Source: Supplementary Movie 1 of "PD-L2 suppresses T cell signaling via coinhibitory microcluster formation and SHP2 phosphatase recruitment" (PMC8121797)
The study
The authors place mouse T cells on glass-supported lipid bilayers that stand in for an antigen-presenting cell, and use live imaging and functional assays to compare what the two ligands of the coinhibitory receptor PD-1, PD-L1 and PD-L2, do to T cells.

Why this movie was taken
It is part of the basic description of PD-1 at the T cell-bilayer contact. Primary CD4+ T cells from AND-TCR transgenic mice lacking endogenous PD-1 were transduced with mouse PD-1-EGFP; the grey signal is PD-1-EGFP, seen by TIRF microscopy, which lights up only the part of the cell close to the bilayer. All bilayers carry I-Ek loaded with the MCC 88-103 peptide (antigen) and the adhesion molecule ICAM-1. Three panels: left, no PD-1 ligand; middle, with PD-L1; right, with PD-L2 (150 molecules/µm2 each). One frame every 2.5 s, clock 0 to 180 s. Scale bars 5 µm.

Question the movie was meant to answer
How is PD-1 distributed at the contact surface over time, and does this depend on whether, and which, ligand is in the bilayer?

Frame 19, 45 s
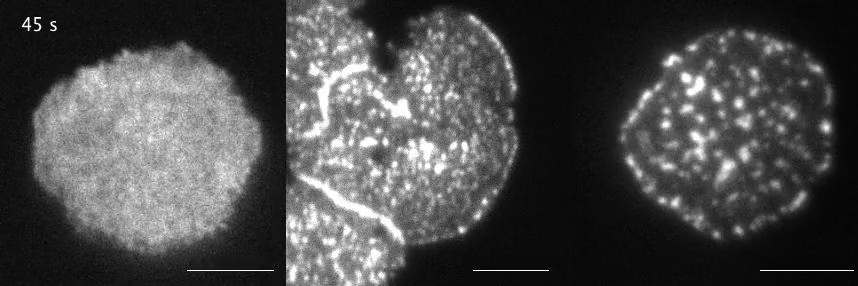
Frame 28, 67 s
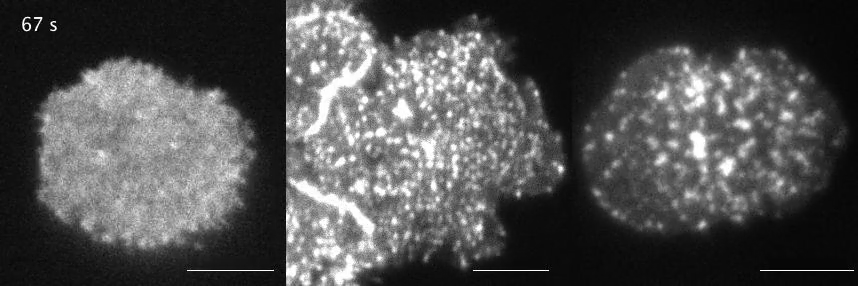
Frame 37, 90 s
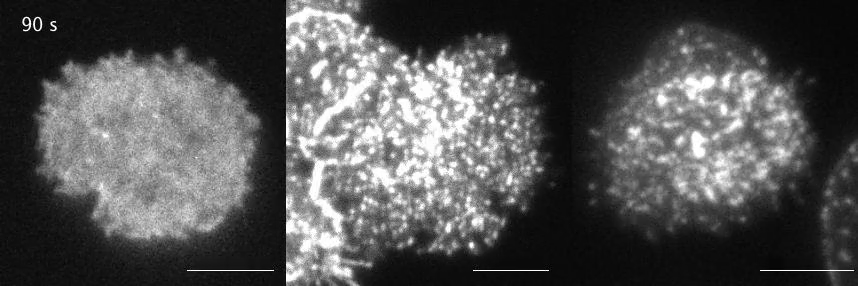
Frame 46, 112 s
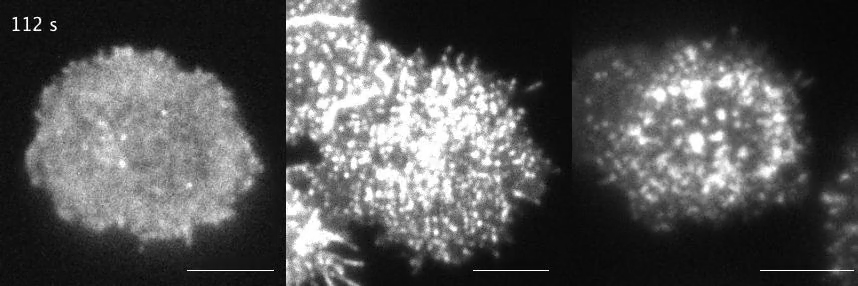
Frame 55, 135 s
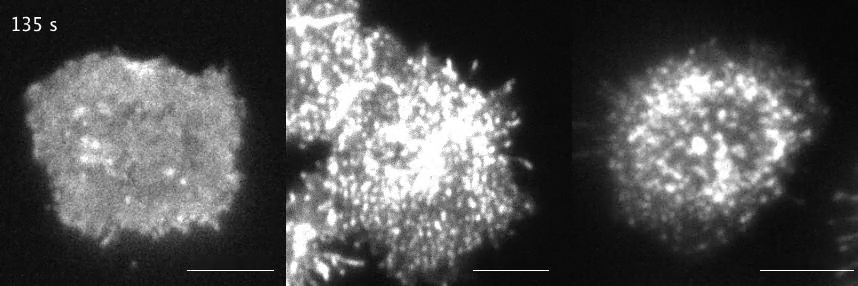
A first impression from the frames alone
The late PD-1-poor pocket may have a persistent precursor at 40 s, around which PD-1 later gathers. Seen: the notes date the pocket to about 135-137 s, but the close-ups show a small dim patch in nearly the same place at 40-45 s (frames 17-19). It recurs at 55-90 s (frames 23-37), then as a dim area bordered by growing clusters at 107-117 s (frames 44-48), and becomes the deep pocket of frames 56-68. Its position shifts by only about 2 µm over 140 s, while puncta around it move, merge and brighten. Inference: the gap is probably not a by-product of the final accumulation. It may be a pre-existing site that PD-1 clusters avoid or stop at, such as a persistent membrane lift-off, an actin-poor or centrosome/secretory region, or a TCR-rich centre from which PD-1 is excluded. From other work, costimulatory receptors can occupy a zone beside or around the TCR-dense centre, so a PD-1-poor core is plausible, but TCR is not imaged here.

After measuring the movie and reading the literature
Late PD-1 gap traced to an earlier zone
In the one T cell that could be followed on a PD-L1 bilayer, the dark hole in the late PD-1 accumulation lies in a PD-1-poor zone already visible at about 40 s, which drifted with its surroundings and partly refilled and darkened again on the way.

This rests on one pocket in one cell. No second movie, membrane label or TCR label exists, so neither generality nor cause can be tested.

A T cell on a PD-L1 bilayer gathers PD-1 clusters towards the middle of its contact, and by about 140 s a dark hole sits in the left part of the bright mass. The first reader proposed a precursor at 40 s. Tracking every frame supports the link.

A 1.2-µm patch darkens over frames 14-16, becomes the deepest interior minimum and falls below the cell's diffuse PD-1 level. Followed backwards, the late pocket ends on it, with the best mean contrast of 24 starts. Followed forwards from 27 early minima, the early patch is again best, and only 2 of the 27 reach the pocket. The drift of neighbouring puncta independently carries it to within about 0.3 µm of the pocket.

It is not an unchanging hole. It refilled at 20-22, admitted puncta at 38-40, nearly closed at 50-55 and darkened again at 55-56. A kymograph shows a cluster-poor gap narrowing between a stream from the left and a stationary central mass. Clipping sharpens its late edge.

My preferred account is a cluster-poor region carried and compressed by inward flow. Brief lift-off inside it is an inference. In the early episode the patch dims in place, keeping its pattern (r = 0.91), as a vertical movement under TIRF would do. The late drop does not keep its pattern (r = 0.57), and neither does the first step of the early one (r = 0.46), so lateral rearrangement remains possible there. Abrupt dimming is also common: these two drops rank 2nd and 8th of 47 in the panel, and 15 occur in the no-ligand cell.

A synapse-centre reading is weakened because the late flow converges about 2.3 µm away, though the early flow centre is too uncertain to exclude it. A TCR-rich core is untested.

The passages read in the paper mention no precursor, and its stills of this cell omit the key times. It does show PD-1 around TCR-filled holes at 10 min in other cells. The nearest other result is a fixed T cell in which TCR clusters ring a patch raised about 100 nm. What remains new is one live PD-1 case in which a late gap is traced to an earlier zone; whether early gaps predict late ones needs many cells.

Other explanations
1. One persistent fixed site (centrosome/secretory or actin-poor centre) avoided by PD-1: about 15%. For: continuous dim zone. Against: it was bright before frame 15, puncta enter at 38-40, and it drifts with local flow. The fitted flow sink in frames 34-73 is at (147-148, 160-165), about 2.2-2.5 µm away. But in frames 19-33 the fitted sink, (104,143) with a wide interval (x 74-119), overlaps the zone, so an early central position is not excluded. No organelle is labelled.

2. TCR-rich core excluding PD-1: about 10%. For: Fig. 1c at 10 min shows TCR in holes of the PD-1 network under PD-L1. Against: PD-1 and TCR coincide at 2 min in the paper, and the early patch dims in place. TCR is not imaged in this movie; a later TCR contribution is not excluded.

3. Unrelated early and late gaps that coincide: about 10%. For: the early patch refills and the pocket nearly closes at 50-55. Against: best lineage in each test.

4. Noise, display or clipping artefact: under 2%. The core is unclipped and the patch spans many pixels and frames; clipping only exaggerates the late edge.

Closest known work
Nearest: PMC8587899 (opened). One T cell on a bilayer fixed just before cSMAC formation had TCR clusters ringing a central membrane patch elevated about 100 nm. Same: a cluster ring around a raised patch. Differs: TCR, fixed, no time course. Left as new: a live PD-1 example in which the late gap is traced to a zone seen about 100 s earlier (1 cell, height not measured).
PMC8121797, source (opened): PD-1 around TCR-filled holes at 10 min; no precursor.
PMC10244369 (passages opened): same group, human PD-1 clusters moving to the c-SMAC; no gap in the passages read; its figures and movie were not seen.
PMC4923147 (passages opened): review; CD28 and CTLA-4 in a CD3-low part of the cSMAC; not PD-1, no early dim zone.
PMC4361759 (passages opened): TIRF fluctuations in T cell microvillar contacts read as vertical motion of about 67 nm; supports the principle, different structure.
PMC4448150 (abstract opening only): cortical actin falls across the synapse within 1 min; a lead only.

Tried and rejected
Fixed-position reading at (92,152) and (111,153): fails, the zone drifts. Late flow-centre reading: sink 2.2-2.5 µm away. Abrupt dimming as unique to this site: rejected (47 drops over 25% in the panel). One-frame onset for the early patch: corrected to two steps. In-place dimming for the late episode: not supported (r = 0.57). Minimum-cost path as a strict null: too permissive. Comparable persistent site in the PD-L2 or no-ligand cell: not found or not comparable. First script failed on an import.

